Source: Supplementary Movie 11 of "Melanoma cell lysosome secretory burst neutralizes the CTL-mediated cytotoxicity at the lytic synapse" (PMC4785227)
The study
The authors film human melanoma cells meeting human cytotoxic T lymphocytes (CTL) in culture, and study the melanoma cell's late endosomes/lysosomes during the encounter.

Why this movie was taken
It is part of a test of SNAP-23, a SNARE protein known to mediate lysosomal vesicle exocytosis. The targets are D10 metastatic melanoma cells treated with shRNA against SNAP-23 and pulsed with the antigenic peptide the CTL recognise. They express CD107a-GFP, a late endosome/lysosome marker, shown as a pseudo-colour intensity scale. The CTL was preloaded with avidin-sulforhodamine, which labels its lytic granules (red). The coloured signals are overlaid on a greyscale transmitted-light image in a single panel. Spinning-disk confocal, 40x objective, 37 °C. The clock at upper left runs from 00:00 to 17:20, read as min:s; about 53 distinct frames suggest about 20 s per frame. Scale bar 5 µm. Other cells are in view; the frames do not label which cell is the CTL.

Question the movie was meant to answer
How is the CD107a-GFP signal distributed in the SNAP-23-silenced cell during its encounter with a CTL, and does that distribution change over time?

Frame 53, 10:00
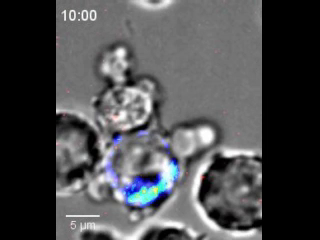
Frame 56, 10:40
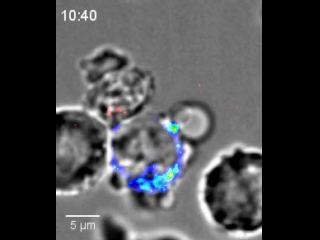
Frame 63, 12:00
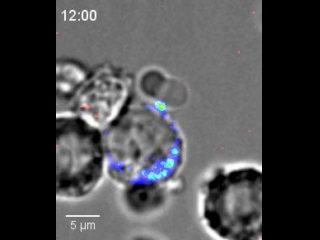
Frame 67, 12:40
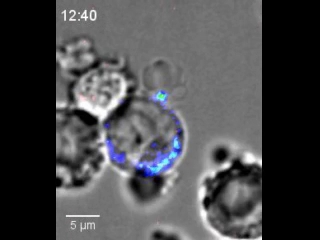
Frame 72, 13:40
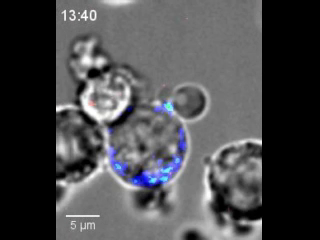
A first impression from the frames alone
Lysosomes form a lasting compact cluster at a bleb neck although the CTL contact stays nearly empty. The frames show a tight CD107a-GFP patch, separate from the main pool, at the bleb neck from 10:40. It is still there at 13:40 apart from a dip at 12:20, and is gone or out of plane by 14:20. My notes put it at about a sixth of the signal, against a few percent or less at the CTL contact. Calcium entry at damaged membrane is known to recruit lysosomes. Inference: this SNAP-23-silenced cell may still deliver lysosomes to a damage site but fail to fuse them, leaving a docked, unconsumed cluster. Alternatively, lysosomes may be trapped by cortex rebuilding at the neck. Either reading would separate lysosome delivery from delivery to the synapse.

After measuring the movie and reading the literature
Lysosome marker gathers at one bleb's base
In one melanoma cell with less SNAP-23, a small bright spot of lysosome marker was seen beside a large membrane bubble in nine of ten consecutive images while the nearby killer-cell contact stayed almost empty, but this one-plane movie cannot show whether lysosomes were recruited there, trapped there, or simply came into view.

This is one event in one cell, and its cause is untested: there are no volumes, no second silenced CD107a-GFP cell, and no calcium, wound, actin or fusion readout.

What is seen: a killer T cell engages a melanoma cell with reduced SNAP-23, whose lysosome marker stays mostly on the far side, as the paper reports. After duplicated frames are removed, a compact patch lies at the base of a large pale bleb at nine of ten time points from 10:40 to 13:40. It dips at 12:20 and is gone by 14:00. A 1.2 µm-radius disc holds 16-24% of displayed signal outside the dip; the sector facing the T cell holds 1.3% or less, but was nearly empty beforehand too. Values are ordinal pseudo-colour readings in one plane.

Several measurements weaken the special reading. The share is inflated because the rest of the cell dims by about half and later recovers. Before stable T-cell attachment, the same cell carried a separate cortical spot that matched the patch in brightness and held 17% of signal at 00:40; only small blebs lay near it. The bleb outlasts the patch. The patch disappears as the bleb interior flips from dark to bright, suggesting an axial shift, although it survived an earlier opposite change. The patch did stay beside a moving bleb, and in the six images where isolation was scored it exceeded all earlier CD107a spots but one, so chance slicing alone is unlikely.

Comparison is thin. The patch repeats in none of two other CD107a-GFP movies, neither silenced. The blebbing control has a continuous ring with marker entering bleb bases. Two SNAP-23-normal avidin movies show small spots near bleb bases; the silenced one, sampled, shows none. That is compatible with a fusion defect but does not test it; silencing is 60-70%.

I favour a cortical lysosome clump carried through the plane with the bleb, then trapping at the neck, with membrane folds a further rival (PMC13213987, opened). Wound recruitment with failed fusion is least supported of the biological readings.

The paper reports the empty synapse, not the patch. Fig. 6a shows the 12:20 dip image, and its times are half the movie's, so the patch lasted about three or one and a half minutes. No paper found describes such clusters in T-cell targets. What remains new is the description of one patch.

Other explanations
(1) Trapping or crowding of vesicles at the neck by cortex rebuilding, geometry or inflow, about 25%. For: position and persistence; the control cell's marker also enters bleb bases; small blebs lay near the earlier spot. Against: necks are unmarked at 10:00-10:20 and largely after 14:00 though blebs remain; no actin marker.
(2) CD107a in folded plasma membrane at the bleb base (PMC13213987), about 8%. For: such folds gather some membrane proteins in several cell lines. Against: folds track expansion and retraction; CD107a-GFP is mainly intracellular; nothing on lysosomal proteins in the passages read.
(3) Damage-recruited lysosomes docked but unfused because SNAP-23 is low, about 7%. For: lysosome exocytosis in wound resealing is known; silencing lowers avidin uptake in the paper. Against: no wound, calcium or fusion readout here; SNAP-23 is reduced 60-70%, not absent; a similar spot existed before stable attachment; the patch disappears within minutes. Avidin spots near bleb bases in SNAP-23-normal cells and none seen at a bleb in the silenced avidin cell are compatible with a fusion defect but do not test it.
(4) Noise, display or transfer artefact, about 2%: it recurs in nine separate images and lies on the melanoma cell edge.

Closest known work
Nearest opened: PMC4785227 (source): same movie and nearly empty synapse; neck patch not discussed. PMC13213987 (opened by passages): caveolin-1 and Piezo1 accumulate transiently at bleb bases in membrane folds; same place, but not lysosomes, CTL attack or SNAP-23. What is left as new is one descriptive event: a CD107a patch at a bleb base in one silenced cell. Not opened, abstracts or search openings only: PMC4814109 (lysosome exocytosis in resealing), PMC10161044 and PMC10667805 (early endosomes in repair), PMC8253594 (cofilin-1 at melanoma bleb necks), PMC7817837 (calcium rise in expanding blebs, so bleb calcium need not mean a perforin wound). Seven title/abstract searches found no lysosome clusters at bleb necks in CTL targets.

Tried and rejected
Repeated frames: removed; do not create the persistence. Permanent bleaching: rejected, signal recovers. Global focus: Laplacian variance 29-34 across the window, no jump at onset, yet bleb contrast flips at loss, so a local axial shift remains open. Cell radius: fit pulled by the patch, not used. 'Unique spot': rejected on share and brightness; one earlier image also matches isolation. 'Specific to silencing': not testable, 1 silenced CD107a movie.

